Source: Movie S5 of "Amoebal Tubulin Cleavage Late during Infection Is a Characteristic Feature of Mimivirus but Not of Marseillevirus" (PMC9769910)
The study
The authors infect the free-living amoeba Acanthamoeba castellanii with one of two giant DNA viruses, Mimivirus or Marseillevirus, and compare what each does to the shape, cytoskeleton and fate of the host cell, using fixed-cell staining, Western blots and live imaging.

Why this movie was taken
It belongs to a set of time-lapse movies following infected cells late in infection; companion movies show Mimivirus. Here A. castellanii trophozoites were infected with Marseillevirus. The images are greyscale transmitted light (differential interference contrast, DIC), with no fluorescence shown. Cells for this type of recording were kept in PYG growth medium without agarose. The view is a single small panel cropped from a larger field made by tile scanning and stitching, so a straight line in the image may be a stitching artefact. The recording is described as between 24 and 44 h after infection; the exact times of the first and last frames, the frame interval and the scale are not given. The file was identified by its order and caption.

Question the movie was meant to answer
What happens to Marseillevirus-infected amoebae late in infection, and how, if at all, does virus leave them?

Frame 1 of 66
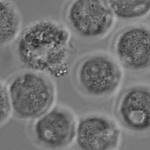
Acanthamoeba castellanii trophozoites are in the late phase of a Marseillevirus infection, and nearly all have lost the shape of a feeding amoeba. A healthy trophozoite spreads on the substrate, crawls on actin-driven pseudopods with spiny acanthopodia, engulfs food and pumps out water with a contractile vacuole. Marseillevirus, known from other work to be about 250 nm across, enters by uptake, singly or packed in vesicles, and builds its particles in a cytoplasmic factory. The experiment asks whether progeny leave by bursting the host, in vesicles, or hardly at all.

Most cells here are rounded and smooth-edged with no evident acanthopodia, which suggests the actin cortex no longer drives protrusion. Their intact outlines and granular, vacuolated cytoplasm show that they have not burst; the large clear vacuole in one could be contractile or digestive. Rounding alone cannot separate infection from stress or early encystment.

One cell differs: its border is ragged, its contents are coarse and clumped, and refractile granules sit at its edge as if spilling out. It has probably lost membrane integrity and may already be lysed. Single virions are too small to resolve, so those granules are more likely organelles, vesicles or aggregates.

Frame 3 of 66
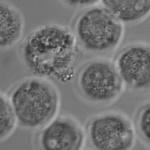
The rounded amoebae remain intact, and no new lysis occurs. They shift by different amounts and in somewhat different directions, so a shared drift of the whole field cannot explain all the movement. Without visible pseudopods, they are probably loosely attached and being carried or rolling, although weak residual motility is possible. Their granules and vacuoles also change arrangement, either because the cytoplasm is still moving or because rolling brings other parts into focus. Smooth borders around changing contents suggest that these cells still hold together as enclosed bodies late in infection.

The ragged amoeba contrasts with them: its dark clumps, pale centre and attached refractile granules keep nearly the same arrangement as it shifts. That fixed interior strengthens the case that it was already dead, its contents perhaps coagulated or trapped in residual cortex. The earlier "spilling out" reading should be softened, because the granules stay attached and do not disperse, giving no evidence of ongoing release.

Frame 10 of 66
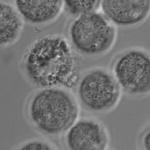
The rounded amoebae keep holding together, and none bursts or visibly sheds material. Those below the ragged cell travel sideways almost as a group, while those above it move less and in other directions. Without protrusions or elongation toward the direction of travel, this looks more like loosely attached cells carried by local flow or nudged by neighbours than like crawling. Their granules are rearranged repeatedly inside smooth borders, so cytoplasmic motion remains possible, but rolling is too. One lower amoeba no longer shows its large clear vacuole; a contractile vacuole could have emptied, though rotation out of focus would look the same.

The ragged amoeba turns by nearly 20° as one body, its dark clumps and pale centre keeping their pattern, as a coagulated corpse would. Its edge cluster changes more: the refractile granules give way to pale rounded bodies in frames 7, 9 and 10, with granules partly back in frame 8. These look like vesicles or blebs, but such quick switching while the corpse rocks fits that edge tilting better than swelling. They stay attached, so this shows neither dispersal nor viral release, and the cell is still probably dead.

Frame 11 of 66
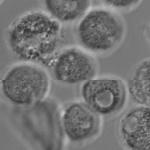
The ragged amoeba still holds together as a corpse rather than dissolving into the medium. It has rocked back by about 20°, its dark clumps and pale centre keeping their pattern, and its edge cluster again shows compact refractile granules instead of pale rounded bodies. That return argues that the bodies were the same material seen tilted, not vesicles that had swollen for good. Most of the large displacement is shared with its immediate neighbours, so it is probably a field shift or drift, not sudden migration. One intact neighbour now lies against the refractile cluster. That contact shows neither uptake nor virus transfer, and a few faint specks beside the corpse are too little to establish shedding.

Among the amoebae now in view, one encloses a large, sharply bounded clear vacuole, so it still maintains an internal membrane compartment. It could be contractile or digestive, and its filling was not seen. Its flat top lies on a stitching seam and is not evidence of rupture. Two amoebae at the far side have coarser cytoplasm, perhaps early deterioration, but no bursting is visible. The blurred, elongated body is out of focus, so resumed crawling cannot be inferred.

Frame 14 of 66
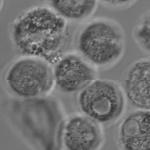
The amoebae still persist as separate, enclosed cells, and none lyses. The neighbour that lay against the corpse's refractile cluster slides past it while the cluster stays with the corpse. The contact was therefore not firm adhesion and ended without visible engulfment, although uptake of individual virions would be invisible here. The corpse drifts slightly in the opposite direction to several intact neighbours, again favouring passive, loosely attached cells over crawling.

The vacuolated amoeba now shows a complete, rounded border clear of the seam. Its large vacuole stays nearly the same size in every frame. A healthy contractile vacuole fills and empties repeatedly, so this one may be stalled or digestive, but with an unknown frame interval, cycles between frames could be missed.

The rounded cell beside the corpse now has a pale indentation in its granular cytoplasm, within a smooth outer edge. A peripheral vacuole, local cytoplasmic retraction or rotation could explain it; nothing is seen leaving there.

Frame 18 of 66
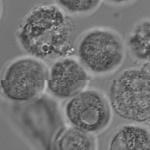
The dead amoeba still holds together. Its dark clumps, a small dark ring and the attached refractile cluster all turn the same way by a similar amount, so it is probably rotating as one loosely anchored body, with its contents trapped in a coagulated remnant. The side above the cluster has become more diffuse and granular, either from gradual breakdown or because tilting exposes a thinner part. No spreading cloud of material appears.

Intact neighbours keep smooth borders. The pale indentation beside the corpse persists, then fades while the outer edge stays closed. That argues against a lasting tear and fits rotation or a transient vacuole. The enclosed vacuole elsewhere barely changes size, again showing no emptying.

Drift brings more of two altered amoebae into view. One has coarse dark clumps and may be a second degenerating cell. The other is large, granular and irregularly edged, with a small bulge beside it; it may be swollen or simply flattened. Neither was seen bursting, and viral exit remains undemonstrated.

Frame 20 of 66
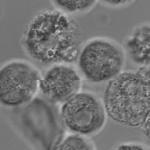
The dead amoeba continues to rearrange at its edge without falling apart. Its dark ring and pale centre persist, while the compact refractile granules at its edge give way to several larger, pale rounded bodies still attached to the remnant. These could be vesicles swelling in a leaky corpse, but the same change came between frames 7 and 10 and had reversed by frame 11, so the cluster tilted into another view is likelier. None detaches, so they cannot be called virus-filled vesicles or counted as viral exit.

In the vacuolated amoeba, a dark curved fold appears against the vacuole and part of its rim becomes less distinct, but the clear space stays about the same size. The vacuole has probably turned or been indented by cytoplasm rather than emptied.

The large granular amoeba keeps a closed, thin outline with little of the bright halo around its rounded neighbours. It is therefore probably flattened, or swollen with dilute cytoplasm; neither establishes lysis. The other rounded amoebae stay smooth-edged, drifting past the corpse without bursting.

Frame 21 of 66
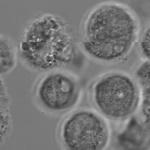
The dead amoeba holds its contents together while the intact cells around it are replaced. Its dark ring, pale centre and clumps keep nearly the same arrangement, turned only slightly, but none of its former neighbours can be matched with confidence. The stitching seam has moved as well, so the view has been re-cut onto another part of the field. The corpse's unchanged place in view therefore does not mean that it sticks to the substrate. The corpse and its neighbours must have travelled apart, by flow, a disturbance of the dish or during a longer gap between frames. Crawling is less likely, because the new arrivals are rounded and show no pseudopods.

The vacuole in the small amoeba below the corpse therefore cannot be read as the earlier large vacuole shrinking. These amoebae still have closed borders, and the notch in the upper one lies on the stitching seam, as does the dark block at the corpse's edge.

The corpse's pale rounded bodies are less distinct, with one elongated body still attached. They may have collapsed or tilted out of focus. The blurred dark patch nearby has no traceable origin, so viral release remains unshown.

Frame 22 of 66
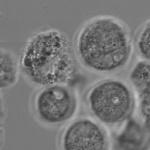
The amoebae again persist without lysing, and this time each can be recognised, so the exchange of neighbours in the previous interval was an isolated disturbance. The small amoeba below the corpse keeps its vacuole at about the same size, while the vacuole and the dark granule beside it swing together around the cell. That fits rolling, though circulating cytoplasm is possible. It does not look like emptying. The upper amoeba now shows a closed, rounded border, confirming that its notch was a stitching fault.

The corpse moves with, and slightly more than, its neighbours, narrowing the gap to the small amoeba, so it too is loosely held rather than anchored. Its dark edge "block" also proves to be a real clump, only squared off by the seam. The elongated body is no longer distinct, and its place is now finely granular. It may have collapsed or tilted away, but no detached body is visible. The blurred patch travels with the corpse, suggesting attachment or shared drift, not demonstrated viral release.

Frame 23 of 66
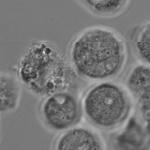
The dead amoeba continues to rearrange as a loose remnant: its dark clumps regroup on one side, a round dark body stands out at its lower edge, and the side facing the intact cells becomes paler and more granular. Weakening of whatever binds its contents could do this, as could tilting. The blurred patch is no longer distinct, and a faint granular fringe lies near its place. It may be the same material brought into focus, so it cannot be counted as newly released virus.

The intact amoebae crowd together without bursting. The small one moves opposite to its larger neighbours, so whole-field drift cannot explain everything, but it shows no pseudopod. Its vacuole now appears wedge-shaped against the cell border, with the dark granule still on its flank. The two have turned together again, so further rolling fits; a contractile vacuole docking at the membrane is possible, but discharge is not shown.

Another amoeba, with coarse dark peripheral contents, drifts into view, its visible border still smooth.

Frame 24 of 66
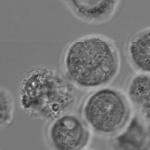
The small intact amoeba keeps its vacuole: it is again a rounded clear compartment with dark material beside it, about as large as before or slightly larger. This argues against discharge during the interval, and the earlier wedge was more likely a turned view than a vacuole docking at the membrane. The larger upper amoeba slides while its dark groove and pale vacuole keep nearly the same arrangement, so it was carried with little rolling, and its cytoplasm is not being stirred vigorously.

The corpse and the small amoeba travel together, farther than the larger cells, probably because both are loosely held. The corpse's round dark body now looks like a ring with a pale centre, fitting a vesicle or inclusion seen at another focus, and its margin remains granular without a spreading cloud.

The amoeba drifting in from above shows a broad pale interior with dark cytoplasm crowded into a rim, perhaps around a large vacuole. Its visible border is closed, so neither lysis nor viral exit is shown.

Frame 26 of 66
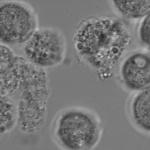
The dead amoeba is changing shape at its margin, the nearest thing yet to material leaving it. It first reorganises into a rounder body with two ring-like inclusions. Then its underside narrows, and refractile granules hang from it on a short stalk. Because the clumps and rings above keep their arrangement, simple rotation explains this poorly; sagging residual cortex, extruded contents or outside debris could. The granules remain attached, so viral release is not shown.

The large displacement is a shared field jump: corpse and intact neighbours keep their relative positions. The small amoeba keeps its vacuole at a similar size. The crescent-rimmed amoeba, now out of view, did enclose a large clear vacuole, as suspected. The large upper amoeba lost its groove and pale vacuole, so it probably rolled after all.

The jump reveals flat, finely granular amoebae with irregular, faint edges and little halo. They may be spread or leaky, but none was seen lysing.

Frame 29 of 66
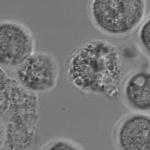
The dead amoeba pulls together rather than shedding its stalk. The hanging refractile granules swing sideways, stay attached, and end up pressed against the underside as the stalk shortens. Slack residual cortex folding back, or the corpse tilting, could do this, so calling it "the nearest thing yet to material leaving" was too strong. The main dark clump and pale area persist, but one ring-like inclusion loses its sharp outline and another, at the opposite edge, becomes clearer, again fitting tilt or a focus change. The straightened, serrated side may partly be an image-compression effect, so it is not evidence of a torn edge.

A blurred dark body that was against the corpse's edge now lies across a small gap from it. A detached fragment is possible, but so is out-of-focus debris passing by, so viral exit remains unshown.

The intact amoebae keep closed borders, mostly drifting together, and the small one's vacuole stays about the same size. The flat granular amoebae also hold their faint outlines, so none is visibly dispersing.

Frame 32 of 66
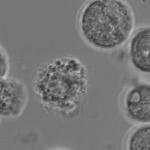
The dead amoeba's margin loosens, but its remnant still holds together. Its contents regroup early into a paler centre ringed by dark clumps, and finely granular material now fringes much of the edge; this arrangement then barely changes. Such a single step fits the corpse tipping over or a focus change better than steady disintegration, although weakening of its residual cortex is possible. The refractile granules underneath now look like one curved, elongated body, still attached.

The corpse moves off with its granular neighbour, while the blurred dark body stays near the intact amoebae on the other side. That body is therefore not bound to the corpse, but its origin was never seen, so this is not viral exit.

The small intact amoeba's vacuole briefly looks smaller and irregular, then is clear and oval again, more like turning than a completed discharge. A neighbour shows a faint inner line parallel to its border; early cyst wall is conceivable, but focus fringes are likelier. No cell lyses.

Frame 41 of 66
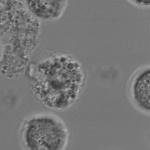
The dead amoeba rolls as one loosely held body and briefly trails its contents, but it does not break up. Early in the interval its refractile granules extend again from the underside, at the tip of a pale lobe about a third as long as the remnant is wide. Slack residual cortex or an attached vesicle could form such a lobe. A field jump follows. The flat granular amoeba and its coarse-grained companion from before are still there; the corpse has been carried well past them, and the vacuolated amoeba has left the view. The corpse then turns in one direction by roughly 120°, so the tuft passes from its flank over the top and ends facing the flat amoeba, a paler sector turning with it. The tuft never visibly detaches.

Rolling also exposes a smoother edge opposite the tuft, so part of the cell envelope may persist; "ragged" described only one face.

The flat amoeba keeps its broad, lobed, halo-free outline while the corpse approaches, as expected of a spread cell or adherent leaky remnant; no lysis or contact-dependent transfer is shown. The rounded neighbour below meets the corpse and separates intact.

The blurred dark patches now in open medium hold position while the cells move, so they are probably dirt. The earlier dark body moved, so it stays unexplained.

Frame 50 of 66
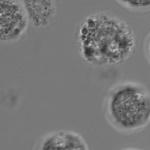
The dead amoeba keeps rolling as one body, and it still has not dispersed. Its refractile tuft first stays on the side facing the flat amoeba, then swings underneath, flattens against the margin and can no longer be made out. The tuft may have folded in or turned out of focus; loss is possible, but no fragment is seen leaving. A pale speck lies just under the corpse in a single frame, and another is carried along with the intact neighbour by the same flow; neither can be traced to the corpse, so they are not viral exit. Dark clumps and small round inclusions shift toward the newly exposed face, and the remnant looks slightly broader, probably a new viewing angle rather than swelling.

The rounded neighbour that had touched the corpse drifts past beneath it, intact. A pale notch with bright granules persists at its edge while the outer border looks closed, suggesting a peripheral vacuole or locally retracted cytoplasm rather than a rupture. Coming this late in infection, the continued integrity of this and other cells argues against synchronous bursting, though not against unresolved release.

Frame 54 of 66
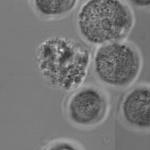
The dead amoeba survives another disturbance as one body. After a field jump replaces its neighbours, its cluster of round dark inclusions lies on roughly the opposite side, now facing the intact cells. The whole pattern of clumps has turned together by about 155° with little other change, so the remnant has spun almost half a turn rather than tipping over or breaking up; contents that were loose would have been scrambled. It then stays in nearly the same orientation while its pale patches and clumps shift modestly. A smooth bright line bounds the inclusion-bearing side, supporting the idea that some envelope still holds the contents in, although halos from adjacent cells may contribute.

The new rounded neighbours start as a touching chain. The smallest then separates from the middle one while all drift past the same region, so their contacts are loose. A small dark body beside the smallest cell is soon no longer visible; its origin was not seen, so it is not evidence of budding or viral exit. That cell's inner contour is clearest only briefly, too little to claim a cyst wall. The upper amoeba's bright peripheral patch persists inside a closed border, probably a vacuole or refractile inclusion. None lyses.

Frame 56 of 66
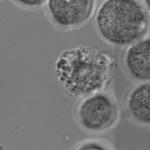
The dead amoeba tilts and drifts but still does not disperse. Its central dark clump stays in nearly the same place within the remnant, so it has not simply spun in the plane. The round inclusions facing the small cell fade, while a group of dark bodies sharpens on the opposite side, partly enclosed by a bright curved line. A residual vacuole or membrane-bound pocket could look like this, but a virus-filled vesicle cannot be inferred.

The middle rounded neighbour moves away and the small one draws closer, so the contacts remain loose. As that gap opens, the corpse's exposed edge looks broken and uneven, with a few dark granules outside it. The envelope may be fraying, but the stitching seam lies nearby and the granules are not seen moving off. The smooth line I took to support a persisting envelope was therefore probably partly the neighbour's halo. Specks elsewhere in the medium have no traceable source, and the intact amoebae remain unlysed.

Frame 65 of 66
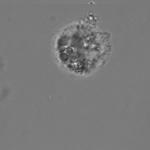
The dead amoeba rolls on as a leaky remnant and now gives the strongest hint yet of shedding, as a few granules rather than a burst. Its refractile granules reappear in frame 57 on the flank facing the intact cells, so the tuft seen earlier was probably hidden, not lost. The corpse drifts away from the small intact cell; a field jump then leaves it alone in open medium, so its neighbours have left the view, not lysed.

Just after the jump, in frame 60, a pale, rounded lobe with a thin closed rim bulges from one shoulder. It resembles a bleb or vesicle; by frame 62 it is no longer distinct and the granular tuft is seen instead. It is not seen to pinch off, and its contents are unknown.

The tuft then moves from the flank to the upper edge as the remnant rolls. It finally extends as a loose trail, with one granule cluster across a small gap. That cluster may have detached, or a thread too thin to resolve may still hold it.

With no neighbour to cast a halo, a smooth rim still bounds the opposite side, restoring the case for a partial envelope. The tuft-bearing side looks granular and open, though its squared edge is probably an image-compression effect. The granules are probably cell debris or vesicles; any virions among them would be unresolved.

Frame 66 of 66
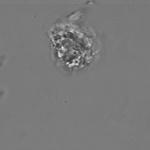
The dead amoeba ends the movie as a coarse, porous-looking remnant, still not dispersed. Its large dark inclusions and smooth rim give way to bright and dark granules with an uneven border. Collapse of the remaining envelope could do this, but so much change in one interval, with the tuft also blurring, fits tilt or refocusing better. The smooth rim is therefore weaker evidence for a partial envelope than I said, although a faint arc still lies outside the granules on one flank.

The corpse and its tuft shift sideways while the far granule cluster hardly moves. This favours detachment of that cluster, but a faint band still points from the tuft toward it, so a slack tether remains possible.

Over the movie, no intact amoeba was seen to burst, and this corpse lost at most a little debris. Gradual leakage from dead cells is possible, but Marseillevirus exit, including in vesicles, was not demonstrated.

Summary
Marseillevirus enters *Acanthamoeba* by uptake and, as known from other work, assembles in a cytoplasmic factory. The recording falls between 24 and 44 h after infection; exact frame times are unknown. Most amoebae in view are rounded, without visible acanthopodia, and drift or roll inside closed borders. Rounding then lysis is the usual effect of marseilleviruses on amoebae (PMC8208085), though stress or early encystment could also round them.

One amoeba is already ragged and clumped at frame 1, so its breakdown was missed. It is probably dead. It then rocks, rolls and spins largely as one body, including almost half a turn between frames 50 and 51. Its refractile edge tuft alternates between compact granules and pale rounded bodies (frames 7, 9, 19), extends as a lobe (frames 26 and 34), and ends as a loose trail (frame 65). By frame 66 the corpse is alone, coarse and porous-looking, its dense part slightly narrower, with a granule cluster lying apart. The missing neighbours left the view; none was seen to lyse.

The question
The movie answers partly. Late-infected amoebae mostly stay rounded and enclosed (frames 1, 18, 24, 41), and no intact cell is seen bursting. In the companion movie of Mimivirus bursting, by contrast, a cell scatters a cloud of countable granules from one frame to the next. Here at most a little debris separates from one corpse (frames 65 and 66), and a thin tether remains possible.

The authors' caption says virus left in vesicles. Marseillevirus can be packed in vesicles from 0.3 to more than 1 µm across (PMC8208085), large enough to see. The pale rounded bodies and the rimmed lobe of frame 60 are the best candidates, but their contents are unlabelled, most come and go as the corpse tilts, and none is seen pinching off. Virions are too small to resolve, infection of individual cells is unlabelled, and few neighbours are followed long. Slow leakage, vesicle release or lysis between frames cannot be excluded.

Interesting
1. The dead amoeba does not disperse (frames 1 to 66). Coagulated cytoplasm or residual cortex might hold it together and trap progeny virus. A persistent remnant does not by itself mean retained virus: the Mimivirus corpse left by a burst also stays compact, and a slowly lysing one narrows by about a third while shedding granules. This corpse kept about the same width until the last frame. I am fairly sure of the persistence, unsure of the cause. Test with a membrane-impermeant dye, actin and capsid labels, and infectivity assays of washed remnants versus medium.

2. Two intact amoebae keep a large clear vacuole (one in frames 11 to 20, another in frames 21 to 34, with a brief dip near frame 31). Infection might stall the contractile vacuole, or these could be digestive vacuoles. Confidence is low, because cycles between frames could be missed. Test with fast imaging, a contractile-vacuole marker and uninfected controls.

3. Flat, granular amoebae without halos (frames 18 and 41) coexist with rounded ones, and many cells are whole after 24 h, although the first study of Marseillevirus reported complete lysis by 12 h (PMC8208085). The cells could be uninfected, at different infection stages, or, for the flat ones, leaky and adherent. I am confident that the forms differ, not why. Test by combining a viral-protein reporter with viability dye and tracking single cells from infection onward.

